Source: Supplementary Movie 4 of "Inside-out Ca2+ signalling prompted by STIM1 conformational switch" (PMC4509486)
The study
STIM1 is a calcium sensor protein in the membrane of the endoplasmic reticulum (ER); ORAI1 is a calcium channel in the plasma membrane. The authors split STIM1 into separate fluorescent pieces and image them in living cells to study how its cytosolic parts, the juxtamembrane coiled-coil region (CC1) and the ORAI-activating domain (CAD, also called SOAR), relate to each other at rest and after ER calcium store depletion.

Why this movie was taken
It belongs to a series in which CC1 is shortened from its C-terminal end to map its relation to CAD. HEK293 cells co-express two constructs, shown side by side in greyscale for the same field: left, mCherry-CAD, the isolated domain without a membrane anchor; right, STIM1-1-265-CFP, a truncated STIM1 with the ER-luminal part, the transmembrane segment and only the first part of CC1. Ionomycin (2.5 µM) is used to deplete ER calcium stores. Live confocal imaging; the printed clock runs from 0 to 150 s over 6 frames. Scale bar 5 µm.

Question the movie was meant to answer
Where are CAD and the truncated STIM1 in the cell, and does the distribution of either one change when ionomycin is added?

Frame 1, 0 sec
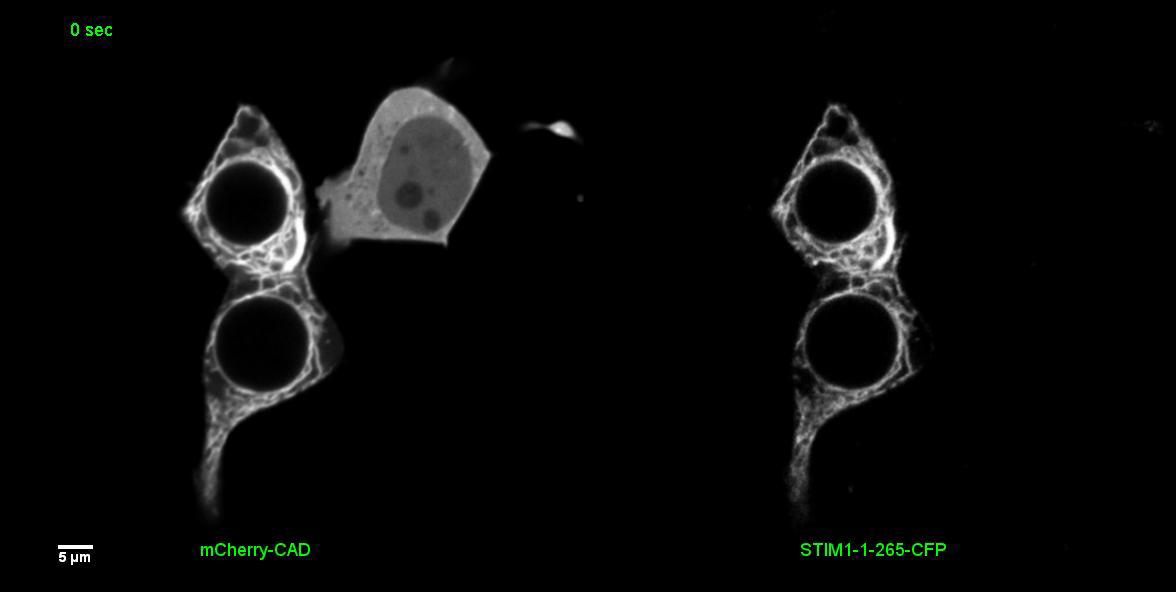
In resting cells, STIM1 spans the ER membrane with its calcium sensor in the lumen and CC1 and CAD in the cytosol. Earlier work indicates that CC1 holds CAD folded back near the ER; when stores empty, the luminal domains associate, CC1 rearranges, and CAD is freed to reach and open ORAI1 at the plasma membrane. Here the clamp is split in two, so CAD has no anchor of its own and can stay at the ER only by binding something there. Ionomycin will test whether store depletion breaks that binding when only the first part of CC1 is present.

At 0 s, CAD is docked on the ER in the two cells that express both constructs: mCherry-CAD traces the same nuclear envelope and reticular network as STIM1-1-265-CFP, and their nuclei are almost empty of it. The neighbour without detectable CFP is a built-in control. Its CAD fills the cytosol and, more weakly, the nucleus, sparing probable nucleoli. The truncated STIM1 therefore appears to recruit CAD, so CC1 up to residue 265 seems sufficient at rest. Faint diffuse CAD in a bulge of the lower cell suggests a small unbound pool. The upper cell's thick bright ER strip is probably stacked membrane from overexpression.

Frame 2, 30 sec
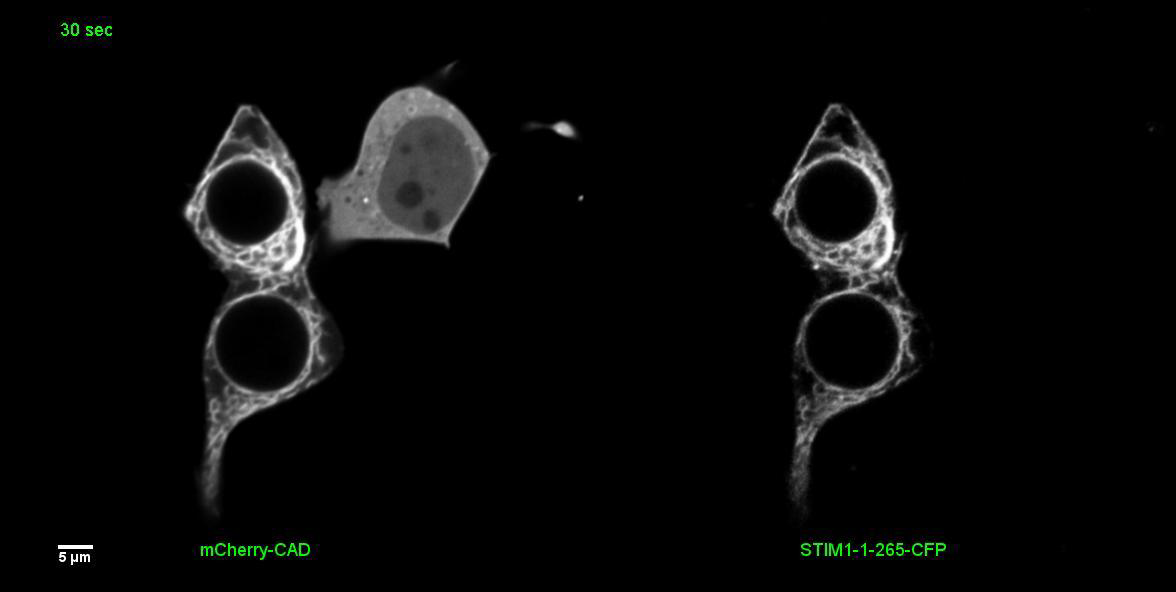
CAD stays bound to the ER through the first 30 s. In both co-expressing cells, mCherry-CAD still follows STIM1-1-265-CFP along the nuclear envelope and network, the gaps between tubules have not clearly filled, and the nuclei remain almost empty. Freed CAD should first raise the haze between tubules, as in the CFP-negative neighbour, whose CAD is still diffuse.

The ER itself has moved. Tubules at the upper cell's tip have rearranged, leaving larger gaps, and the long strand beside the lower cell's bulge now looks shorter and more broken. Both proteins show the same new layout, so CAD travels with the truncated STIM1 as the membrane remodels, which strengthens the case for binding. This is probably ordinary ER motility, although a slight focus shift could contribute. Neither protein has gathered into clear puncta at the cell edge. The frames do not mark when ionomycin was added, so this may still be the resting state.

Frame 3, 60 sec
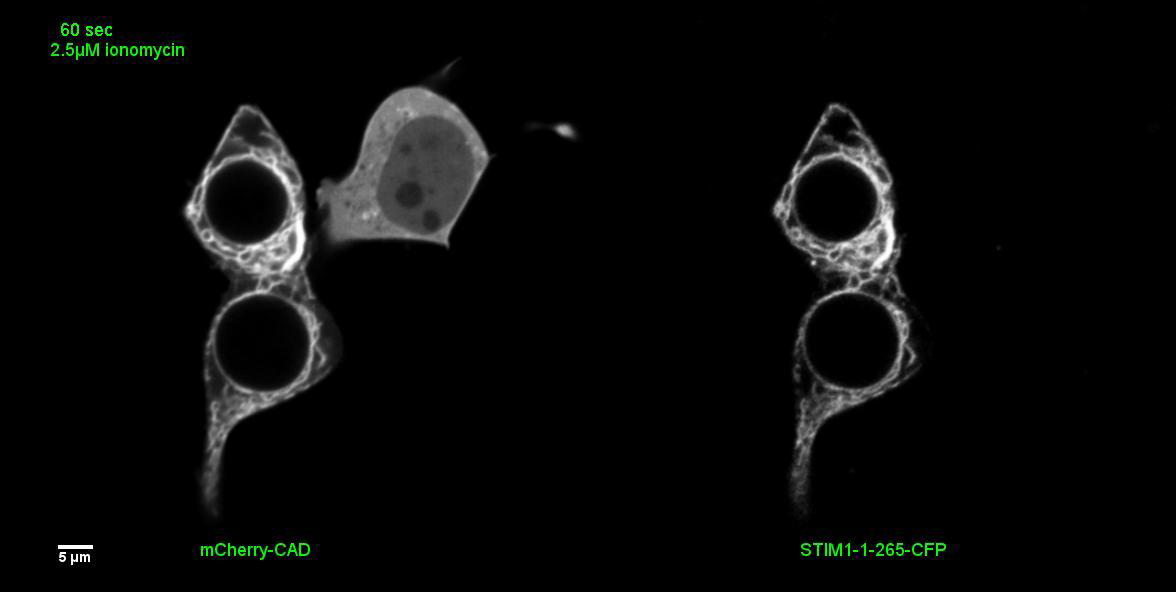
Ionomycin is now marked as present, so the 0 and 30 s frames were the resting baseline, and CAD has not left the ER at this first time point. In both co-expressing cells mCherry-CAD still outlines the nuclear envelope and tubules along with STIM1-1-265-CFP. The nuclei stay almost empty, and neither the gaps between tubules nor the lower cell's bulge shows an obvious rise in diffuse CAD.

Ionomycin carries calcium across membranes and usually begins emptying the ER within seconds to tens of seconds. The frame does not show the exact moment of addition or the calcium level, so the clamp may have resisted depletion or may not yet have been fully challenged. The truncated STIM1 also remains reticular, without clear new puncta.

ER tubules keep rearranging, including small loops near the upper cell's edge, probably through ordinary motility. In the CFP-negative neighbour, CAD remains diffuse.

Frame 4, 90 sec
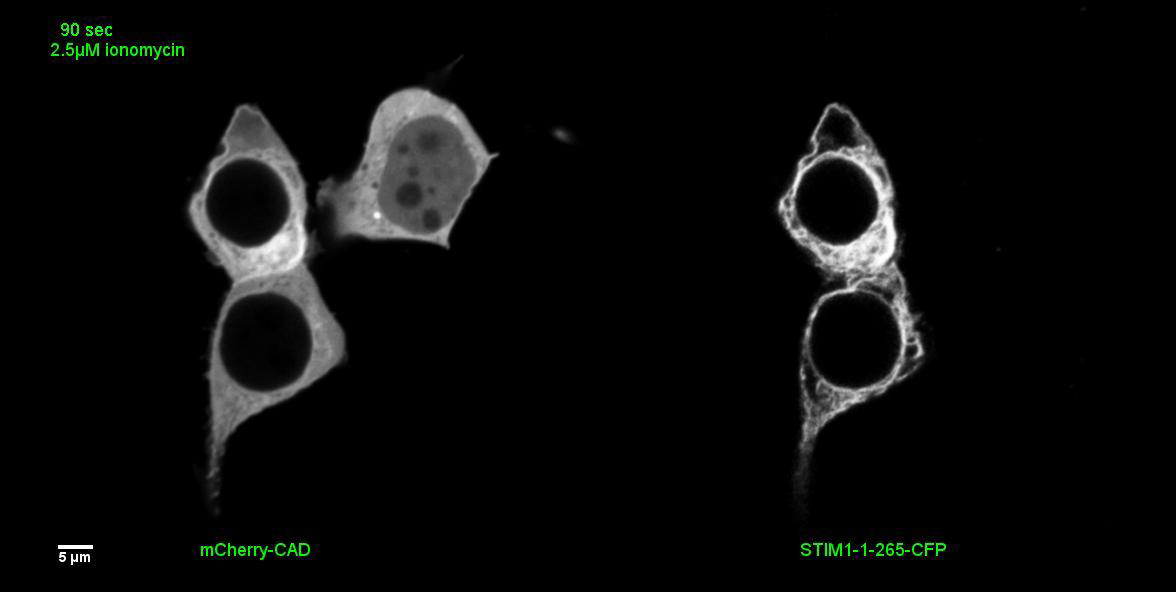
CAD is now coming off the ER in both co-expressing cells, so the delay at 60 s was lag, not resistance. The lower cell is further along: CAD fills the gaps between its tubules and its bulge, and the bright nuclear rim has gone. The upper cell is caught partway. Its CAD is still concentrated over the dense ER and around the nucleus, and falls to about half toward the tip, so release has probably only just begun there or rebinding slows its spread. STIM1-1-265-CFP still sharply outlines the nuclear envelope and tubules: the anchor stayed and its partner left.

In other work, luminal association makes the first CC1 helix let go of CAD and pair with its twin (PMC8651296). Ionomycin without external calcium also frees CAD from a longer STIM1 fragment (PMC9304783), so calcium influx is probably not required, although calcium from the stores could still contribute. CC1 up to 265 thus seems sufficient both to hold CAD and to release it.

Both nuclei remain nearly empty, probably because entry is slow. A CAD line along the contact between the two cells has no matching CFP line and could be plasma membrane. The upper cell's margin has pulled inward beside its tip, perhaps a calcium-driven contraction. The truncated STIM1 looks denser but has no clear puncta; CAD also brightens in the CFP-negative neighbour, so cell shape or focal plane may contribute.

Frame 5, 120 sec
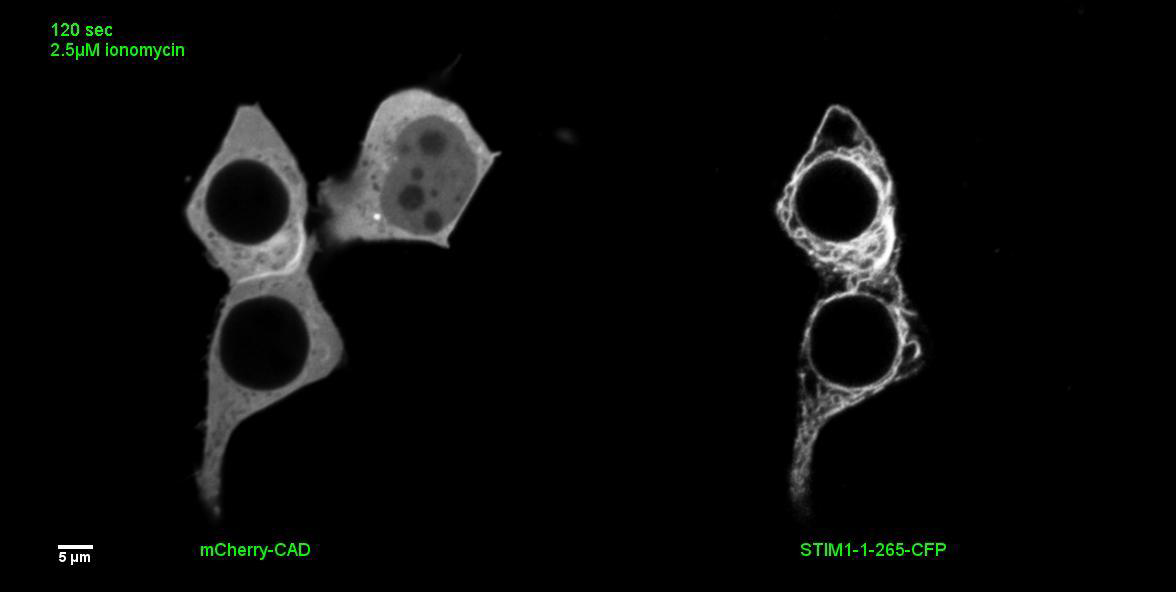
CAD release is now nearly complete in both co-expressing cells, as the upper cell catches up with the lower. In the upper cell, CAD has left the nuclear rim, the perinuclear patch has thinned, and the tip has filled to almost the same level as the surrounding cytosol. CAD now surrounds unlabelled organelles, which stand out as dark holes as in the CFP-negative neighbour. STIM1-1-265-CFP still traces a sharp nuclear envelope and network, without clear puncta, so the anchor is intact. The upper cell's indented margin has straightened again, so that shape change was brief.

The upper cell probably lagged because its dense ER held more binding sites, or because its stores emptied later. Some CAD appears to remain bound: a faint loop in the lower cell's bulge matches a STIM1-1-265 loop, as does the bright curve along the upper cell's dense ER, where CAD is still about one and a half times its level in the tip. The perinuclear patch also overlies dense ER, but could include CAD on another juxtanuclear compartment.

The line along the cell-cell contact persists without an equally bright CFP counterpart, so CAD there may be binding plasma membrane; the lower cell's free edge shows no such enrichment. The nuclei remain nearly empty.

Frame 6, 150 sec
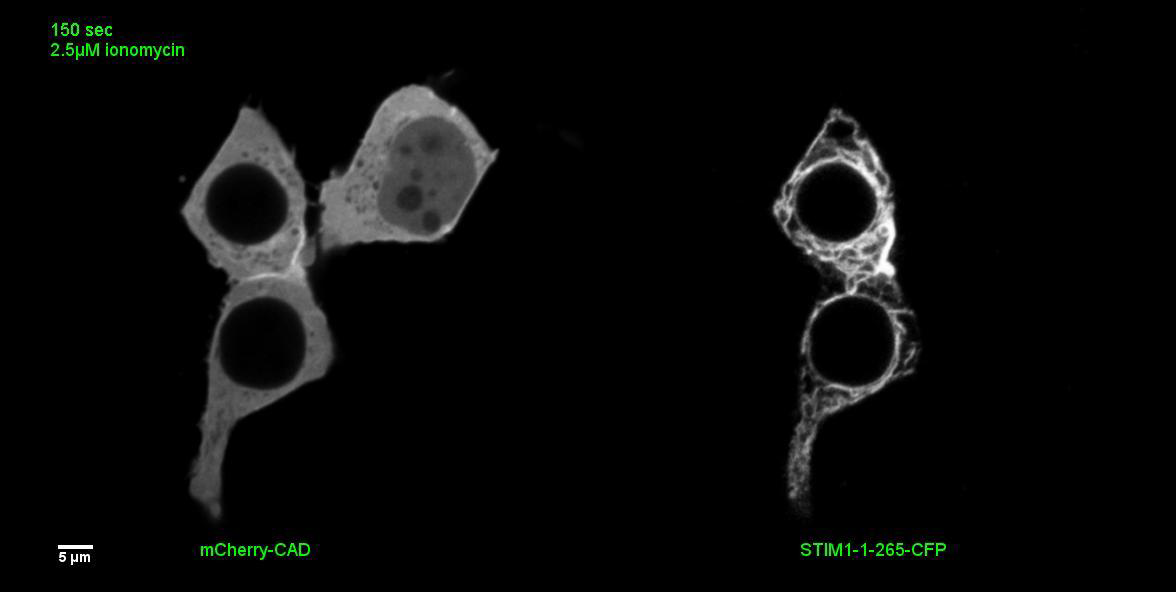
Release of CAD is now essentially complete and has held through the end of the movie. In both co-expressing cells mCherry-CAD is almost even through the cytosol. The last CAD loop in the lower cell's bulge has faded although STIM1-1-265-CFP strands remain there. The bright patch under the upper nucleus has dimmed too, but CAD is dimmer by a similar amount in the rest of the cytosol and in the CFP-negative neighbour, so little of that fall need be further release.

The truncated STIM1 stays on the nuclear envelope and network. The dense ER at the upper cell's corner has compacted into a bright knot. CAD there remains well above the cytosol, by about two thirds, but did not rise as the anchor became denser, so CAD no longer follows anchor density closely. The strip beside it keeps the same enrichment over the cytosol as at 120 s, which points to a small bound fraction that persists. Part of the line along the cell-cell contact still lacks a matching CFP signal and could be CAD at plasma membrane, perhaps on endogenous ORAI1.

The CFP-negative neighbour has changed shape and spread toward the upper cell, but its CAD remains diffuse. The co-expressing nuclei remain dark, consistent with slow nuclear entry.

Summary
STIM1 uses CC1 to hold CAD near the ER until calcium stores empty, and here that clamp works between two separate molecules. At 0 and 30 s, before ionomycin is marked, mCherry-CAD follows STIM1-1-265-CFP along the nuclear envelope and tubules, even as the network rearranges. The CFP-negative neighbour keeps its CAD diffuse, so ER docking appears to need the truncated STIM1. At 60 s ionomycin is marked, but CAD is still docked. By 90 s CAD has spread through the lower cell's cytosol, while the upper cell is caught partway, with its tip only about half filled. Release is nearly complete at 120 s and holds at 150 s, while STIM1-1-265 stays on the ER. Other work suggests that luminal domains associate when calcium leaves them, and that the first CC1 helix then lets CAD go and pairs with its twin (PMC8651296). The movie shows the release, but neither the calcium level nor this rearrangement.

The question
At rest, CAD and STIM1-1-265 share the ER (0 and 30 s). After ionomycin, CAD moves into the cytosol (90 to 150 s), while STIM1-1-265 remains reticular, with some remodelling but no clear puncta. The movie answers the localisation question clearly for two co-expressing cells, with one CFP-negative cell for comparison. CC1 up to residue 265 therefore appears sufficient to hold CAD and to permit its release. The movie answers only partly why CAD leaves: ionomycin also raises cytosolic calcium, ER calcium was not measured, and there is no vehicle control. Calcium influx is probably not required, because ionomycin without external calcium still frees CAD from a longer fragment (PMC9304783). In a companion movie, the C227W mutant of STIM1-1-310 leaves SOAR diffuse even before ionomycin, so changing the anchor can be enough to prevent holding. The minimal CC1 segment needs the shorter constructs.

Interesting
First, released CAD stays out of the nuclei through 150 s, although the neighbour's nucleus holds about 60% of the cytosolic level. CAD may form oligomers that cross nuclear pores slowly, and the neighbour may have had hours, or a cell division, to load its nucleus. Companion movies fit: SOAR never held by the C227W mutant is in the nucleus, whereas SOAR freshly released from wild-type 1-310 stays largely outside for over three minutes. Moderately confident; photobleach the nucleus and follow recovery for longer.

Second, CAD is bright along the contact between the co-expressing cells from 90 s on, partly without an equally bright CFP line. Freed CAD may bind endogenous ORAI1, but the lower cell's free edge shows no such line, so something particular to the contact, such as two apposed membranes, may brighten it. Low confidence; use a membrane marker, ORAI1 knockout cells and a CAD mutant that cannot bind ORAI1.

Third, CAD leaves the lower cell sooner, and the upper cell's dense ER still holds some at 150 s. More binding sites could cause rebinding, or its stores may empty later. Low confidence with two cells and 30 s sampling; image an ER calcium sensor alongside CAD in many cells, and compare release time with CFP level.

